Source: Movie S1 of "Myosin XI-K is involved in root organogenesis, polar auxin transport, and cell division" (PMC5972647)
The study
The authors work with Arabidopsis thaliana seedlings lacking three class XI myosins, motor proteins that move along actin (triple knockout xi-k xi-1 xi-2, "3KO"). They compare these with wild-type Columbia and with a rescued line, "3KOR", in which the knockout carries functional myosin XI-K fused to YFP under its native promoter. They examine root development, auxin responses and dividing root cells.

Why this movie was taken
It is live confocal imaging of a dividing root cell in the rescued 3KOR line, made to complement images of fixed, immunostained cells. Two markers are expressed: myosin XI-K:YFP, and a red fluorescent microtubule marker (called RFP-MBD or mCherry-MBD). The movie's colours are not stated; green is most likely myosin XI-K:YFP and red the microtubules. It is a single merged panel of 25 frames. The methods give one image every 2 min for such recordings, but no clock or scale bar is visible in the first and last frames.

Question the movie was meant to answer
Where is myosin XI-K in a dividing root cell, compared with the microtubules, and does its distribution change over time?

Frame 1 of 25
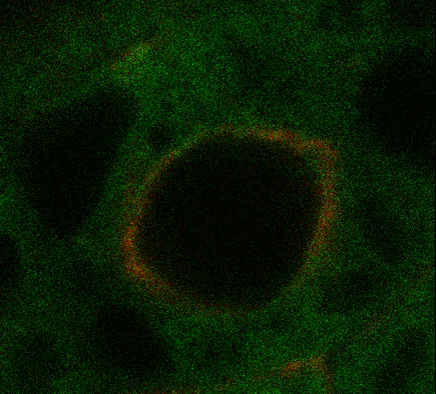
This root cell is probably in late G2 or prophase, with its nucleus intact and its microtubules already arranged for division. The large, round nucleus excludes both markers, and a shell of microtubules surrounds it. The shell is thickest on two opposite flanks, probably the polar caps from which a spindle will form. Roughly at right angles to that axis, short microtubule patches lie on opposite sides of the nucleus, toward the cell edges. They are probably cross-sections of the preprophase band, the cortical ring that marks the future division site, although a single optical section cannot prove this.

In plant cells, the band normally disassembles as the spindle forms. A phragmoplast of microtubules and actin then builds the cell plate outward to the marked site. Myosin XI motors move along actin, and the movie asks whether XI-K accompanies any of these structures. Because the XI-K:YFP fusion is functional, its position should reflect that of the working motor.

For now, XI-K is spread through the cytoplasm, interrupted by dark compartments that are probably vacuoles. It overlaps microtubules in one putative band patch, where its signal looks slightly raised, a hint of enrichment at the division site. Around the nucleus, microtubules dominate, with no clear XI-K concentration.

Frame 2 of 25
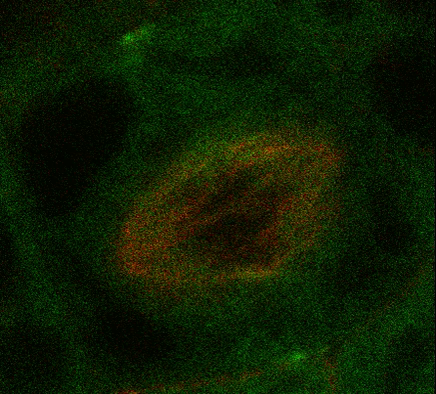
The cell has entered prometaphase: its nuclear envelope has broken down and a spindle is assembling. Microtubules now run through the space that the nucleus kept clear one frame ago, about 2 min earlier if the stated interval applies. The array has become a broad spindle-like body whose ends lie where the thick microtubule flanks were, supporting their reading as polar caps. The dark patches remaining inside are probably condensed chromosomes. Some XI-K signal has also entered the outer part of this region, as expected once the envelope no longer holds cytoplasm out, so it need not mean binding to the spindle.

At the two putative preprophase band sites, microtubules have faded unevenly, by most at one site and by only about a third at the other, while XI-K at both has sharpened into small spots roughly twice as bright as the nearby cytoplasm. The line joining them crosses the spindle axis at nearly a right angle, strengthening the case that they mark the future division plane. XI-K therefore appears to remain, or accumulate, there as the band disassembles, perhaps held by cortical actin or division-site proteins, neither of which is labelled.

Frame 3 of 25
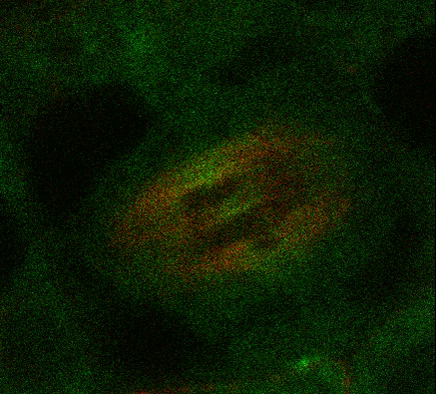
The spindle is still being organised, and XI-K has now entered its interior. The microtubule body has narrowed across its axis, with its fibres running more nearly parallel, as expected while a prometaphase spindle gathers toward bipolarity. The dark patches within it are still separate and stretched along the axis rather than forming a plate across it, so metaphase alignment is not evident. They could be chromosomes or simply gaps between fibre bundles.

XI-K forms a streak between two of these patches and a stronger band along one spindle flank, where it overlaps microtubules and exceeds the nearby cytoplasm. Free mixing after envelope breakdown would not readily explain that excess, so XI-K may be on actin or membranes threaded through and around the spindle.

At the cortex, one XI-K spot persists while the opposite one has blurred into a diffuse patch. Either XI-K dispersed there or the focal plane shifted, so stable retention at both sites is less certain.

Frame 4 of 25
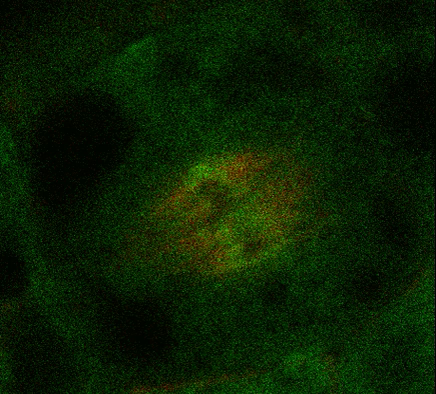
The spindle is compacting toward its equator, and its chromosomes may be congressing into a metaphase plate. The microtubule body is distinctly shorter along its axis, by nearly a fifth. The dark patches, which were stretched along that axis, now fall roughly in a line across it, with microtubules on both sides. Without a DNA marker, alignment remains an inference, and an early anaphase spindle or a different optical section could look similar. Vacuole outlines have also changed, so some of the shortening may be a focal shift.

XI-K has spread from the narrow streak into a broader, patchy zone across the middle of the spindle, and stays concentrated at the equatorial edge of one flank. Microtubules dominate more toward the poles, so XI-K is not simply following microtubule density. It may be on actin or membranes gathered around the chromosomes.

At the cortex, the sharp XI-K spot has become diffuse, while the opposite site, blurred one frame ago, has re-formed a thin streak along the cell edge. Because the two sites trade sharpness rather than fading together, local fluctuation or a small tilt in focus fits as well as loss of XI-K, and steady retention at both remains unproven.

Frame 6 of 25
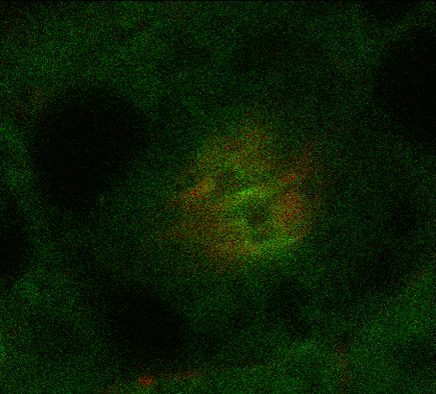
The cell is still in a prometaphase- or metaphase-like state: its spindle continues to shorten, with no sign that chromosomes have separated into two sets. Microtubules first formed clearer parallel bundles as the body widened across its axis without lengthening, then drew in to a shorter, rounder and patchier body, about a third shorter along its axis than four frames ago. This steady compaction fits chromosomes gathering at the equator, the shape expected on the way to metaphase, although spindle tilt or a focal shift could contribute.

XI-K remains inside the spindle throughout, at about twice its level in the surrounding cytoplasm, but not in a fixed pattern. It first returned to a streak along the spindle axis between dark patches, and now borders one dark patch, probably chromosomes, on its two lateral sides, while microtubules dominate on its poleward sides. This repeated excess could reflect actin or membranes around the chromosomes, neither of which is labelled. Actin need not be involved: in moss, a different myosin, myosin VIII, still accumulates on the spindle when actin is depolymerised (PMC4171706).

At the cortex, XI-K at one putative division site is no longer distinguishable and the other is faint, further weakening the case for sustained enrichment there.

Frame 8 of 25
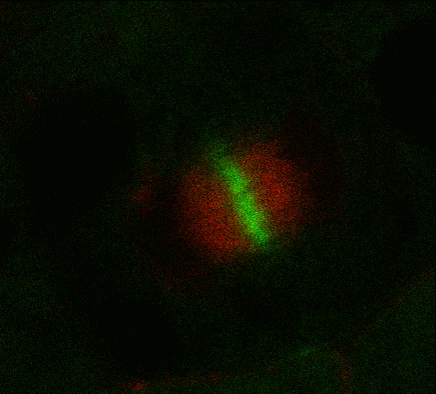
The cell has passed through anaphase into early cytokinesis, and XI-K now gathers at the plane where the cell plate forms. Over two intervals, about 4 min, the spindle first lengthened by nearly a third: microtubules became strongest toward the two poles, with dark patches among them that are probably the separating chromosome sets, while XI-K filled the midzone in streaks along the axis. Microtubules then reorganised into two opposed blocks, an early phragmoplast, and XI-K condensed into a thin band between them, where microtubule signal is low.

XI-K now favours the zone between the chromosome sets. It probably rides on plate-building vesicles or membranes, or on phragmoplast actin, but none of these is labelled; in other Arabidopsis cells XI-K travels mainly on motile endomembrane vesicles along actin (PMC3432474). Cytoplasmic XI-K looks much dimmer, but neighbouring cells dim nearly as much, so most of that fall is probably rescaled brightness; only the small extra loss in this cell could reflect recruitment to the band. The band still ends short of the cell edges, so the plate would have to grow outward. At one putative division site a faint cortical XI-K streak has returned.

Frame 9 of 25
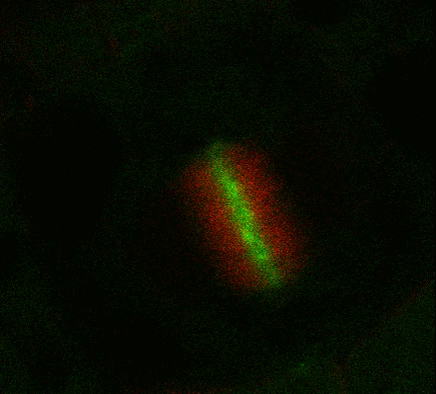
The phragmoplast is expanding sideways, and the XI-K band is lengthening with it. In one interval, about 2 min, the band grew by roughly two-fifths, extending at both ends once the slight drift of the neighbouring cell edge is allowed for. The two microtubule blocks became longer, thinner slabs that end close to the band's tips. In other plant cells, this change involves new microtubules forming at the phragmoplast margin while their distal ends, toward the daughter nuclei, are trimmed; individual microtubules cannot be followed here.

XI-K remains in the midzone between the slabs, brightest centrally and fainter at its growing tips. It could be accumulating as vesicles and plate membrane build up, with the newest regions holding less, though a tilted plate could also dim the ends. Microtubules still flank the whole band, so the phragmoplast has not yet visibly cleared its centre. Neither structure reaches the cortex. Ahead of one end of the band, a small cortical XI-K spot persists, about twice as bright as the cytoplasm around it and in line with the plate; the opposite site shows no clear spot.

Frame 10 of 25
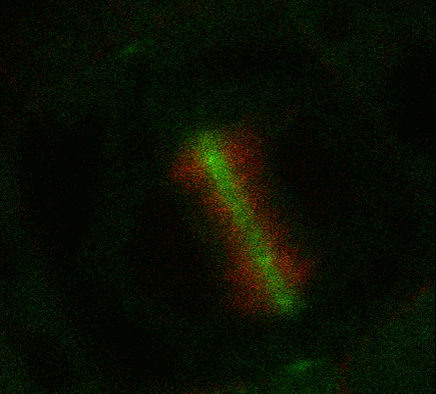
The phragmoplast is changing from a solid array toward a ring, as its microtubules thin in the middle and stay dense at both ends. In section, such a ring appears as two pairs of microtubule patches at the margins, a shape now emerging. In other plant cells, microtubules are lost where the plate is more mature and added at the growing edge. The XI-K band has lengthened again, by about a third, and its brightest stretches have moved from the centre toward the ends. XI-K therefore probably follows the zone of active vesicle delivery or phragmoplast actin, rather than simply accumulating with plate age.

XI-K also now marks two cortical spots, one beyond each end of the band and roughly in line with it; the second has joined the one that was already visible. These are probably the division sites, which revives the idea that XI-K persists at or returns to them, though generally brighter cytoplasm may exaggerate the change. The plate still has a gap to cross on both sides.

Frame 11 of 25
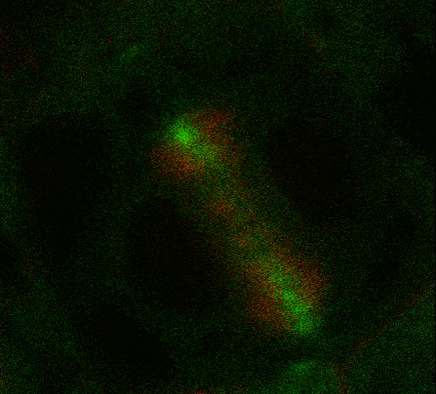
The phragmoplast has become ring-like, and XI-K has moved outward with its growing edge. In section, microtubules now form a pair of dense patches at each margin, with only weaker remnants between them. XI-K is likewise concentrated at the two tips, while the central band has faded to about half its former brightness and spread into a broad haze, still about three times as bright as the nearby cytoplasm. Since the cytoplasm has not dimmed, bleaching is an unlikely cause; a tilted or wavy plate could contribute to the blurring. This strengthens the view that XI-K leaves older plate, probably released as vesicle delivery or actin shifts outward, though relocation of individual motors cannot be seen.

The structure lengthened by about another quarter, roughly equally at both ends. XI-K reaches slightly beyond the flanking microtubules, which could reflect actin at the leading edge. One end is now much nearer its cortical XI-K spot than the other, so contact may be uneven. Both spots are fainter or more diffuse relative to their surroundings, leaving steady cortical retention uncertain.

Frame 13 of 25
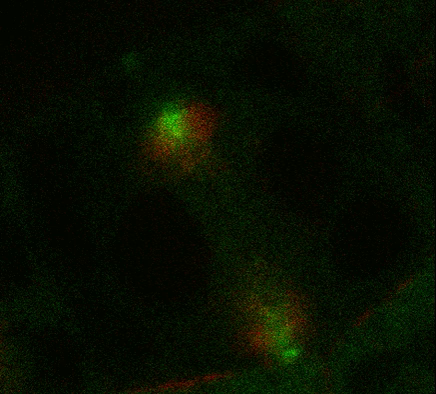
The phragmoplast has reached, or nearly reached, the cortex on one side, making cytokinesis lopsided. There, a narrow XI-K strand first extended beyond the flanking microtubules toward a newly sharpened cortical XI-K spot. One interval later, the microtubule patches had closed in behind it and XI-K almost merged with the spot. This order suggests that XI-K, perhaps on actin linking the plate edge to the division site, precedes the microtubules during final attachment; fusion of plate and parental membrane cannot be seen.

At the opposite margin, XI-K has condensed into a bright cap between two microtubule patches, still separated from its fainter cortical spot by a narrowing gap. The spots' alignment with both advancing edges strengthens their reading as division sites, although their brightness fluctuates.

Microtubules have now cleared from the plate's centre, and XI-K there is only a cytoplasm-like haze. This further supports XI-K following the active margin rather than remaining on older plate.

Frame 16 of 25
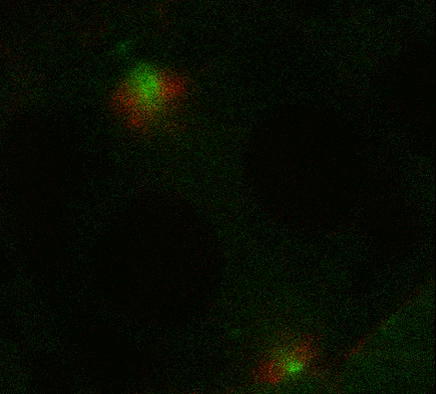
Cytokinesis is finishing unevenly: the plate edge that arrived first is now docked at the cortex, while the opposite edge is still crossing its gap. At the docked edge, the XI-K strand trailing back into the plate has faded, leaving one compact spot. The two microtubule patches have caught up and now flank this spot while shrinking. This fits a phragmoplast trimmed from behind as its last segment converts to plate, with XI-K remaining at the attachment site.

At the lagging edge, the XI-K cap still leads its paired microtubules, and its distance from the cortical spot falls by roughly two-fifths in about 6 min. The spot almost vanishes, then reappears as the cap nears, so steady retention there remains unproven.

Two rounded areas that exclude both markers have enlarged on either side of the plate. They could be reforming daughter nuclei or vacuoles. The cortical spots also lie slightly farther apart, so a focal shift may contribute to the enlargement.

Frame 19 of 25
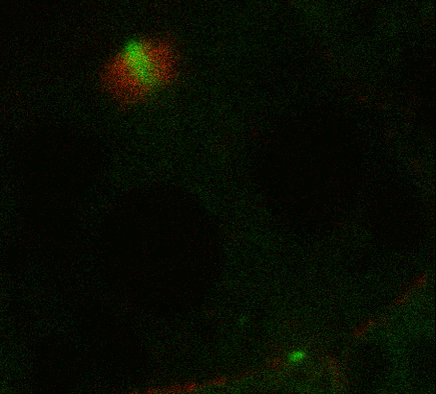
Both edges of the cell plate now seem to have reached the cortex, but the phragmoplast persists only at the late-arriving side. There, XI-K bridged the remaining gap within about 2 min and then merged with the cortical spot into a bar, brightest at its cortical end. The paired microtubules then caught up and now flank most of the bar, repeating the order seen at the first edge: XI-K makes contact, then microtubules close in.

At the first-docked edge, microtubules flattened against the cortex with little overall loss, then almost vanished within the last interval, about 2 min, while XI-K tightened into a small, bright spot. XI-K therefore outlasts the phragmoplast there, probably held by cortical actin or membrane at the new junction; neither is labelled.

Microtubule segments stand out again along the parental edge on both sides of that spot. Similar segments have come and gone there since the first frames, so they may belong to the neighbouring cell or to cortex that drifts in and out of focus, rather than to a newly returning array. A focal shift could also exaggerate the suddenness of the microtubule loss.

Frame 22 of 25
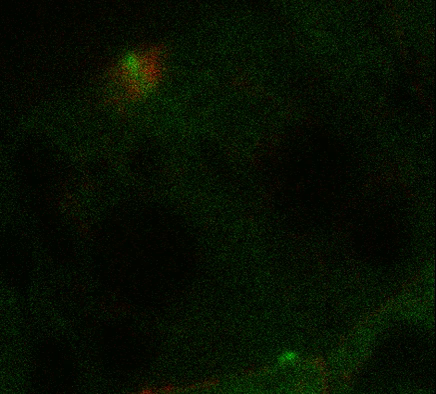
The last segment of phragmoplast is being dismantled at the late-docking side, and XI-K is leaving it. XI-K first trailed faintly inward along the plate, then within one interval lost about half its signal and shortened toward its cortical end. The flanking microtubules stayed dense at that point and fell by about half only in the last interval, unevenly on the two sides. At their inner ends they now blur across the midzone XI-K had filled. Here XI-K depletion began before microtubule loss, which fits vesicle delivery or actin winding down as attachment finishes.

At the first-docked edge, the compact XI-K spot persists with almost no microtubules beside it, though it too is now fading relative to its surroundings. Retention at the new junction therefore looks prolonged but probably temporary. Cytoplasmic XI-K looks brighter, but neighbouring cells brighten at least as much, so this is no evidence that XI-K is being released from the plate.

The parental-edge microtubules fluctuated and nearly vanished on one side, so they give no clear evidence of a returning cortical array.

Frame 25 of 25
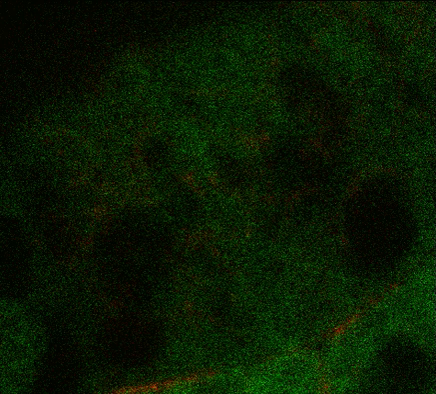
Cytokinesis ends with the phragmoplast gone and XI-K evenly spread through the cytoplasm again. At the late-docking side, XI-K and microtubules faded together: over two intervals the XI-K bar grew steadily weaker against the cytoplasm, from about six to about three times its level, while the microtubules beside it thinned to faint wisps. XI-K had begun to leave this side earlier, so here it does not clearly outlast the microtubules, unlike at the first-docked edge, where a compact XI-K spot remained for about 10 min after the phragmoplast went. The two junctions may simply have been caught in different orientations or depths, or the first may have had longer to build a cortical anchor.

At the first-docked edge, the XI-K spot broadened and dimmed. Both sites then lost XI-K within the last interval, about 2 min. Marker-free compartments changed shape at the same time, so a focal shift may exaggerate this suddenness. Cytoplasmic XI-K looks brighter, but neighbouring cells brightened just as much, so release from the plate is not shown.

Faint microtubule patches and curved strands now appear in the cytoplasm, some beside marker-free compartments. They may be rebuilding interphase arrays. Microtubules also line parts of the parental edge on both sides of the former spot, but similar segments were seen there earlier and could belong to the neighbour.

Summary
This root cell built, used and dismantled successive microtubule arrays, while myosin XI-K, an actin motor, changed location with each stage. Times assume one frame every 2 min. At 0 min, microtubules surrounded an intact nucleus and marked a probable preprophase band, with XI-K mostly cytoplasmic. By 2 min the nuclear envelope had broken down and a spindle was forming; XI-K entered it and stayed patchily enriched to about 10 min, while the spindle shortened steadily by about a third. At about 12 min the spindle lengthened in probable anaphase, and by 14 min XI-K formed a thin band between two phragmoplast microtubule blocks. From 14 to 24 min the phragmoplast widened and hollowed into a probable ring, and XI-K moved from its centre to its edges. One edge reached the cortex at about 24 min, the other by 36 min. At the early-docked junction microtubules almost vanished at about 36 min while a compact XI-K spot lingered about 10 min more; at the late one XI-K began to fall before the microtubules and both then faded together. XI-K was diffuse by 48 min. XI-K probably works with actin and vesicles building the plate, neither of which is labelled.

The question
The movie answers partly: clearly for cytokinesis, less so for earlier stages. XI-K's distribution does change. It is largely cytoplasmic at first, with slight enrichment at a putative preprophase band site (frame 1), then sharper spots at both sites (frame 2). It lies patchily within the spindle without simply matching microtubule density (frames 3–6). It then occupies the midzone between separating chromosomes and phragmoplast microtubules (frames 7–10), concentrates at the expanding margins (frames 11–16), and persists at the new junctions (frames 19–24) before dispersing (frame 25). Cortical spots reappear ahead of the plate, at one site by frames 8–9 and at both by frame 10, but continuous retention at the division site is unproven because they fluctuated. Overall cytoplasmic brightness says little about recruitment or release, since neighbouring cells dimmed and brightened largely in step. This is one cell, in one optical section, without actin, membrane or DNA labels.

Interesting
First, XI-K reached the cortex before the flanking microtubules at both edges (frames 12–19). Actin-based transport or pulling might guide the plate's final attachment. In moss and tobacco, a different myosin, myosin VIII, also marks the division site and the growing phragmoplast, and in moss actin filaments span the gap between phragmoplast edge and cortex (PMC4171706); a maize myosin XI, OPAQUE1, is needed for late phragmoplast guidance (PMC10291019). I am fairly confident of the order in this cell, but not of the cause. Faster volumetric imaging with actin and plate-membrane markers, plus acute actin disruption just before docking, would test it.

Second, XI-K left the plate's centre as microtubules thinned there (frames 10–13), and it outlasted the microtubules at the early-docked junction (frames 19–24) but not clearly at the late one, where it fell first (frames 20–22). Its binding may follow active vesicle delivery, with a separate cortical anchor that forms after docking. Confidence is moderate, lower for the anchor, since focus shifts and the junctions differ. Photobleaching recovery at centre, edge and junction, with a vesicle marker, could separate these.

Third, XI-K in the spindle, around probable chromosomes, rose to about twice its level in the surrounding cytoplasm (frames 4–6). It might organise membranes or actin there, but it could also bind the spindle without actin, or simply be less diluted where large organelles are excluded. Confidence is low to moderate. DNA, endomembrane and actin markers, a free-YFP control, actin depolymerisation and spindle measurements in 3KO would help.

